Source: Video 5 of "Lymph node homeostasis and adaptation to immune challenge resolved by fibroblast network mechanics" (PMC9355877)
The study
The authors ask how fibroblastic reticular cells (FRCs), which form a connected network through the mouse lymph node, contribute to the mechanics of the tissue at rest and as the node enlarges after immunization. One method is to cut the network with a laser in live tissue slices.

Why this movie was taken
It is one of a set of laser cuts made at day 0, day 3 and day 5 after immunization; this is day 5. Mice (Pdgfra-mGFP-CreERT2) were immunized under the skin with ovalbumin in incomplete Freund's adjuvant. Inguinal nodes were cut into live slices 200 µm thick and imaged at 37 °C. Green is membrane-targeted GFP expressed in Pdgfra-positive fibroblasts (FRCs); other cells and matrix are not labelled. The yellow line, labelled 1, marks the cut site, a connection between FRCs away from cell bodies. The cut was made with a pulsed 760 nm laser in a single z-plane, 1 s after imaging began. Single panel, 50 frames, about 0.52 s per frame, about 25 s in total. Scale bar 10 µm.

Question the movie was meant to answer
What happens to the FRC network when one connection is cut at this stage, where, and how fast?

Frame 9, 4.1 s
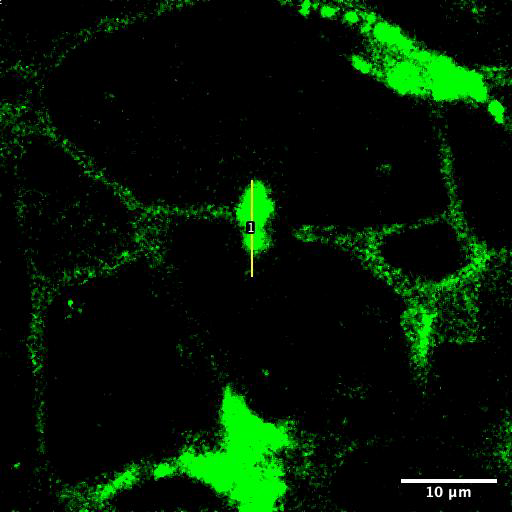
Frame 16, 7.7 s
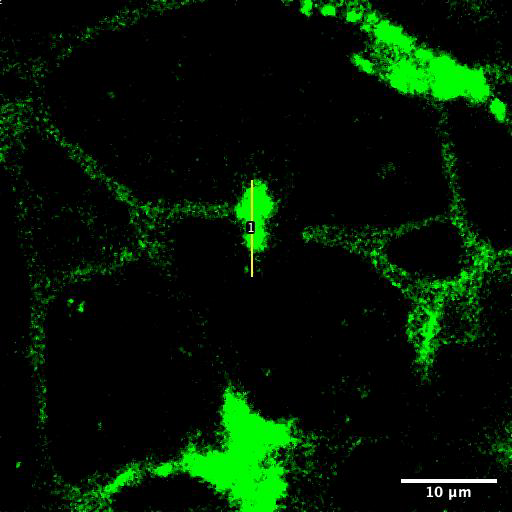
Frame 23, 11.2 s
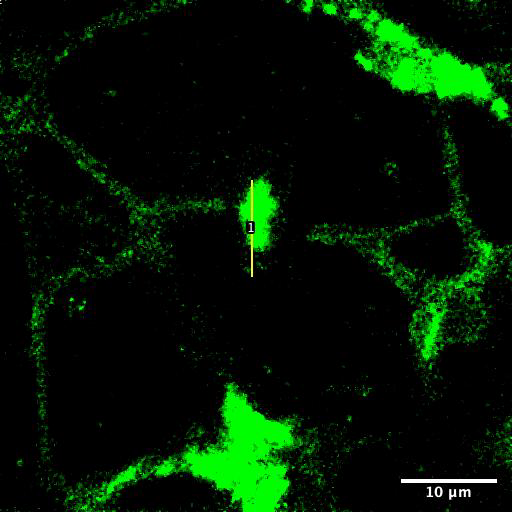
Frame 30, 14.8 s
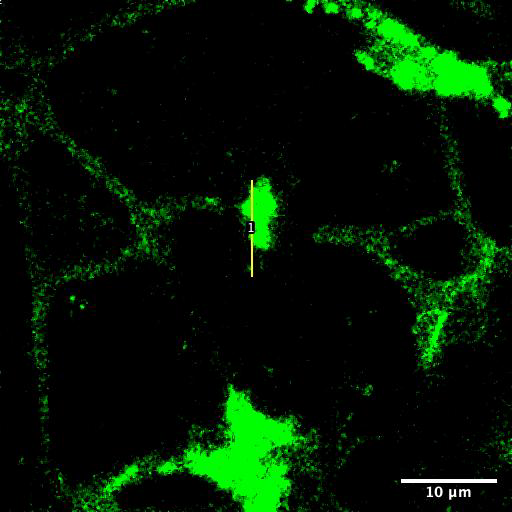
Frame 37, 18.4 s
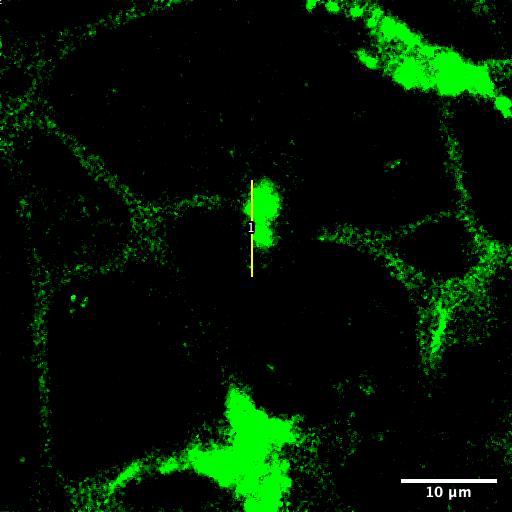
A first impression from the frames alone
Network opening after the first jump follows roughly the logarithm of time, with no clear plateau. Seen (measurements in the notes): junction separation grew by 3.5, 4.3, 5.0 and 5.6 µm at 4.1, 7.7, 14.8 and 25.0 s. Plotted against the logarithm of time since the cut, these four points lie close to a line. Each doubling of time adds a similar amount, about 0.7 µm, on top of a faster initial jump. Established: a single spring-dashpot gives exponential settling, while crosslinked cytoskeleton and fibrous matrix often creep with a broad range of times. Inference: the FRC network with its matrix may have no single relaxation time, so 'settled' at 25 s may only mean slow. This qualifies notes 7 and 8, and makes any fitted half-time depend on movie length. Four points cannot separate a logarithm from a weak power law or two exponentials.

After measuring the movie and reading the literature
Cut lymph-node network keeps slowly opening, not logarithmically
After one strand of the lymph-node fibroblast network is cut, the two sides jump apart within half a second and are still creeping apart when the 25-second movie ends, in this and five sister movies, but the logarithm of time is not the best description and the cause of the slow part is untested.

Cutting one connection between fibroblastic reticular cells releases tension; the question is how the network settles. The first reader, from four times, proposed that the gap grows with the logarithm of time, without a plateau.

Tests missing first: no movie with inhibited contractility or digested matrix is supplied, none lasts beyond 25 s, and I did not refit the other movies to the later frames alone. Mechanism is therefore untested.

I tracked both junctions in all 50 frames. They are 2.0 µm further apart in the first frame after the cut, 3.2 µm at 4 s, 4.6 at 15 s and 5.2 at 25 s. Over the last 10 s the separation grows at 0.075 µm/s, or 0.033 µm/s at the far corner of the fork's "eye"; part of the fork's late motion is probably its own change of shape. The field drifts about 10 px, but two landmarks 44 µm apart separate at only 0.003 µm/s. One pair spanning the cut network grows at 0.023 µm/s, perhaps because it shares the recoil.

The logarithm does poorly over all frames after the cut, 35-76 AICc units behind for four landmarks, and under-predicts the last 10 s. In the reader's own window, from 4 s, it is behind by only 5-14, so the case there is weaker. A single exponential from zero fails. A jump plus one slow exponential, tau 13-19 s, is best or near-best from 4 s on, so a broad range of times is allowed but not required. The fitted tau rises from 2.6 to 12.9 s with window length, as the reader warned.

Counting the five other cut movies, 6 of 6 still widen after 15 s, and none prefers the logarithm. Results against a simple picture: the resting Video 1 slows most and fits one exponential after a jump (tau 5.3 s); Video 13 also prefers that form; tau falls rather than rises with window in both; Video 3's background pairs account for up to a third of its late slope; Video 1 has no drift control.

The paper plots recoil for 25 s from manual marks. Its mean curves flatten after 15-20 s and many individual ones become exactly horizontal, unlike the six tracked movies. Why is untested. The nearest paper, a companion study, found double-exponential relaxation in compressed whole nodes; cut stress fibres fit an offset plus one exponential.

Verdict: slow creep confirmed in these six movies; logarithm not supported; "no single relaxation time" holds only in needing a fast and a slow stage. What remains is a caution that displacement at 25 s may not be an end point.

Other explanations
1. Logarithm as the law: about 5%. For: four sparse points look linear; in frames 9-50 it loses by only 3-14; its forecast error is slightly smaller than that of jump+one exponential in 4 of 5 other movies (0.12-0.13 v 0.15-0.22 µm). Against: never the best full-window fit in 6 of 6 movies, with three or more landmarks in the main one.
2. Non-uniform slice drift causes the late part: about 8% here. For: large drift; upper left to top right grows 0.023 µm/s; in Video 3 two pairs grow 0.013-0.014 µm/s, a third of that cut's 0.042; Video 1 has no control. Against: the other pairs are at most 0.008 µm/s, against 0.023-0.075 across cuts. That the faster main pair shares in the recoil is inference.
3. One slow exponential after the jump, with a plateau after 25 s: about 40%, a version of the best explanation. Best from frame 9 here and best overall in Videos 13 and 1; worse by 16-28 in the main movie and Videos 3, 4 and 14.
4. Local shape change of the fork adds to the late signal: about 60%, as a contribution. Fork 0.075 v eye corner 0.033 µm/s; but the corner still creeps. The alternative, that recoil simply fades with distance, was not separated.
5. Active contraction rather than passive creep: cannot be told. Day-5 curves under ROCK inhibition are smaller overall, which does not isolate the slow phase.

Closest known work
PMC9355878 (opened), nearest: compressed whole lymph nodes relax as a double exponential, seconds then minutes, and laser cuts of the same network give immediate recoil followed by local repositioning. Same: two-stage relaxation and network recoil in this tissue. Differs: the two times come from organ compression; cuts were reduced to recoil velocity in the passages read. Left as new: only that tracked strand cuts are still widening at 25 s.
PMC9355877 (opened): same movie and experiment, recoil curves plotted with a plateau, no law fitted in the passages read.
PMC4559901 (opened): single stress fibres cut in cultured cells, fitted by offset plus one exponential over 80 s. Same: offset plus slow exponential. Differs: isolated fibres, no tissue.
PMC7075927 (abstract only): double power-law relaxation of cells by AFM. Differs: indentation.
PMC13734012 (abstract only): elastic and viscoelastic recoil of laser-cut tendon collagen. Differs: tendon.
PMC4656187 (searched inside, no matching passage): not used.

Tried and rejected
- First fork track hit the 32-px search limit (stuck at 31.43 px); repeated with 60 px.
- Other templates and windows change total growth, not the late creep.
- Frozen frames: none.
- Log, single exponential from zero, jump+linear: poor over frames 3-50 in the main movie.
- Changed cut time and subtracted stretch: output truncated after the log row at t0 = 0.55 s (log 58 behind there); rest unused.
- Weak tracks: Video 1 lower junction scores 0.5-0.7 early; Video 13 lower junction 0.7 at first and noisy.
- Not run: log refit to frames 9-50 in the other movies; background pairs in Video 1; model-recovery test on simulated curves; any test of mechanism.

